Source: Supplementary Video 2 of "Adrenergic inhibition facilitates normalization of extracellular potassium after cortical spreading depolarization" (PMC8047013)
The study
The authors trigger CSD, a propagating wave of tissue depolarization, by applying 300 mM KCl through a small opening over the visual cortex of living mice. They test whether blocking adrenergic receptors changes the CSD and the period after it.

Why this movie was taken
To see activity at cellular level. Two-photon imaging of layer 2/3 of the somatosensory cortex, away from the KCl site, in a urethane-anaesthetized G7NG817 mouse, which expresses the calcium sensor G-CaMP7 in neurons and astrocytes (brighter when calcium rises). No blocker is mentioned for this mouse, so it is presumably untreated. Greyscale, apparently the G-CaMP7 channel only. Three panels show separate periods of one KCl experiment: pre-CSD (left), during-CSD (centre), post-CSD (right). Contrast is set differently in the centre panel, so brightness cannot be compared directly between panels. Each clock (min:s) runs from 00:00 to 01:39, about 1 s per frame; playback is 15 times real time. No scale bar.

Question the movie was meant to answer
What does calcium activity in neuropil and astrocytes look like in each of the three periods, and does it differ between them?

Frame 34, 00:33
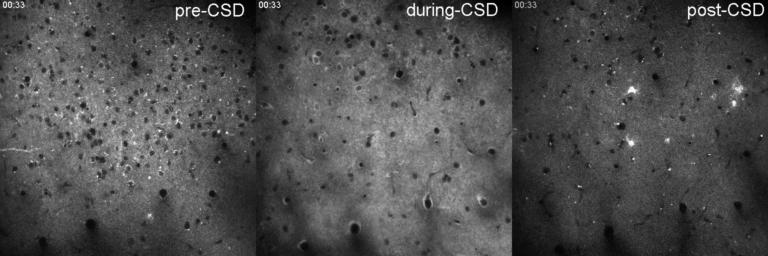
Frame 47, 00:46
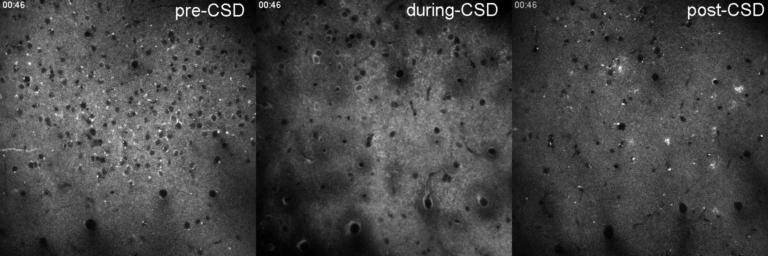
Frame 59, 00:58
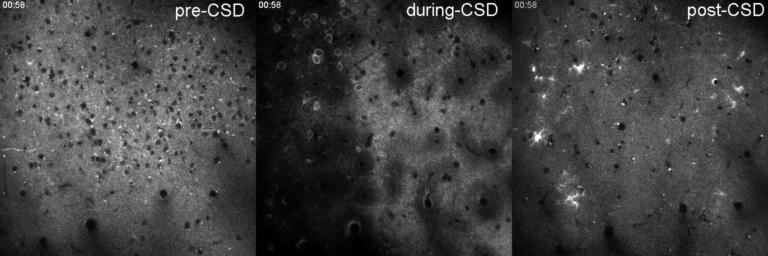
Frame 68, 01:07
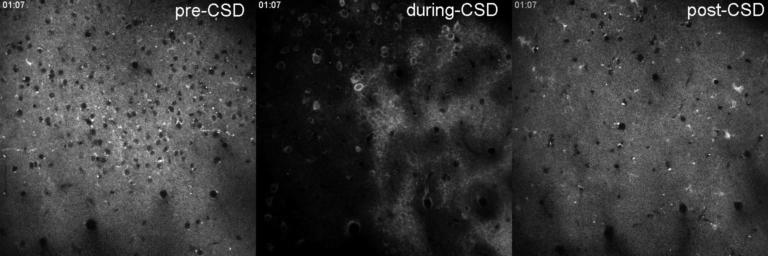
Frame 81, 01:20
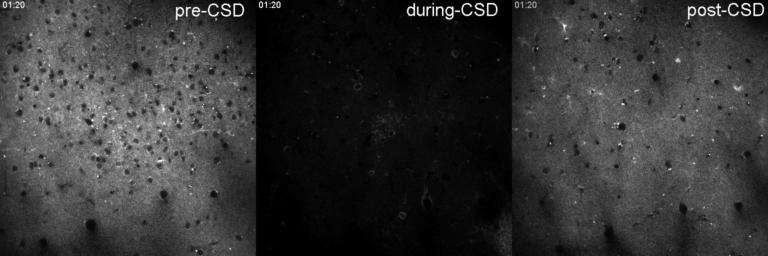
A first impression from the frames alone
Calcium clears outward from vessels, leaving strips midway between them as the last loaded tissue. Seen: dark halos start at some vessels by about 00:30, widen and join, and the remaining loaded tissue forms strips between them. Established: CSD sharply raises oxygen demand, and oxygen falls with distance from supplying vessels. Inference: local oxygen may set when pumps win and membranes repolarize, so the plateau lasts longest in watershed tissue. The background mentions no such pattern. Vessel-based potassium or glutamate removal by endfeet would give a similar geometry.

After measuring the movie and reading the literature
Calcium fades first around some brain blood vessels
After one wave of depolarization filled a mouse's cortex with calcium signal, the signal sank first around a few of the vessel-like spots and stayed high in strips between them, while the final collapse came only slightly earlier beside those spots than in the strips.

What this movie cannot show comes first: vessels are unlabelled and no oxygen, flow, potassium or reference channel accompanies the wave. The cause is untested, and everything rests on one wave in one animal.

When the spreading depolarization crosses the field, neuropil fills with calcium signal in about five seconds and empties over the next minute. The first reader saw it empty outward from vessels, leaving strips midway between. With each pixel scaled to its own loaded and final levels, five by-eye halos fall to half about 15 to 26 frames before nearby strips. Objectively, 6 of 35 dark spots carry a halo stronger than 95% of random points, including 3 of the 6 largest; the ten largest together exceed chance (p=0.0008). Most spots do not, and distance to the nearest large spot predicts clearing only weakly (p=0.06-0.20). So the pattern belongs to some vessels, and 'midway' is not established.

Two parts of the account change. First, outward growth is mostly deepening. The half-contrast radius is steady in 3 of 6 halos and creeps out by 3-6 px in the other 3, while a fixed brightness contour, nearer to what the eye follows, grows from nothing to 21-29 px in all six. Second, strips stay bright chiefly because they fall less during the plateau. The later collapse reaches half 1-4 frames earlier beside the vessel in 4 of 5 halos and at the same time in the fifth, and varies by 2.2 frames across the right half against 9.3 for the half-level time. The two timings are not independent: they still correlate (rho 0.57) after a plane is removed, with a shallow slope of 0.13. On the larger scale clearing runs left to right, unrelated to wave arrival.

I infer a supply or removal gradient around some vessels during the plateau, followed by a larger-scale repolarization. Oxygen from arterioles is the leading candidate at about even odds; endfoot removal of potassium or glutamate is open. A shadow is unlikely, since bright rims persist inside halos and baseline ratios at two vessels are nearly even, though they vary more at two others and dilation is not excluded.

The paper prints one patchy clearing image (Fig. 2A, 415 s) but does not discuss it. The nearest paper I opened, PMC3743836, models oxygen-limited recovery with one lumped vessel. What is left as new is the measured calcium halo and its two phases, probably a fresh view of the hypoxia pattern that I recall, but could not open, from Takano et al. 2007.

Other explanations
Endfoot or vessel removal of potassium or glutamate (about 25%). For: same geometry; bright rims at vessel walls persist inside halos. Against: endfeet cover all vessels (established), yet most dark spots lack halos; but many spots may be nuclei, not vessels, so this is weak. Untested.

Vessel shadow or absorption (about 8%). For: shadows exist in the lower field, and late/pre-wave baseline does vary locally by up to about 10 points ((235,151): 0.60 near, 0.69-0.72 far; (172,204) reversed, 0.67 to 0.57-0.59). Against: at (143,73) and (204,80) that ratio is 0.69/0.72 and 0.68/0.74 near/far, too small for the roughly two-fold signal gap at frame 60; bright rims stay visible inside dark halos. Lumen size by a crude measure is steady at (143,73) to frame 45, but the measure rises later at several vessels, for example (235,151) 25 px at frame 29 to 54 at frame 50, probably because the surround itself darkens. Dilation is therefore not excluded there.

pH quenching of G-CaMP7 (about 7%). The paper raises acidification. Better-supplied tissue should be less acid and brighter, the reverse of what is seen (inference). Untested.

Chance overlap of patchy clearing with dark spots (about 10% that vessels are not the centres). For: distance test p=0.06-0.20. Against: p=0.0008 for the largest spots, 6 of 35 against about 2 expected, and near-circular halos centred on spots.

Later-arriving tissue clearing later: rejected, rho -0.05.

Indicator saturation above 1 uM makes the level non-linear in calcium and can exaggerate the contrast between phases, but does not create vessel centring.

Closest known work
Nearest opened: PMC3743836 (passages), a model in which oxygen supply sets Na/K pump rate and CSD recovery. Same: oxygen-limited recovery. Differs: one lumped vessel radius, no space around vessels and no calcium. Left as new: the measured halo pattern and its two phases.
PMC8037646 (passages): astrocyte calcium and arteriole diameter after SD in mouse somatosensory cortex; no perivascular clearing in the passages returned.
PMC6594042 (passages): endfoot swelling and arteriole constriction in CSD; no calcium halo in the passages returned.
PMC9259543 (passages): review, repolarization needs the ATP-dependent pump; no halo in the passages returned.
Takano et al. 2007 (not opened; title 'Cortical spreading depression causes and coincides with tissue hypoxia' seen in reference lists): from memory, NADH imaging showed hypoxic tissue away from vessels, the likely known kind. A lead only.
PMC4491545, PMC3049473, PMC4816793: tried, not in the open collection.

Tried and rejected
Arrival order as cause (rho -0.05). A halo at every dark spot (6 of 35; 6.5% of small spots). Strict watershed geometry (p=0.06-0.20). My own first claim that halos do not spread: narrowed to 3 of 6 after measuring all six. My first claim of near-independent collapse: narrowed by rho 0.57; across all 17 right-half spots the median collapse difference is 0.0 frames. The steepest-slope map fails inside some halos, where the early fall is steeper, so collapse half-time was used. Video S1 as a repeat (too coarse). Ten literature searches of open titles and abstracts found no perivascular calcium halo in CSD.

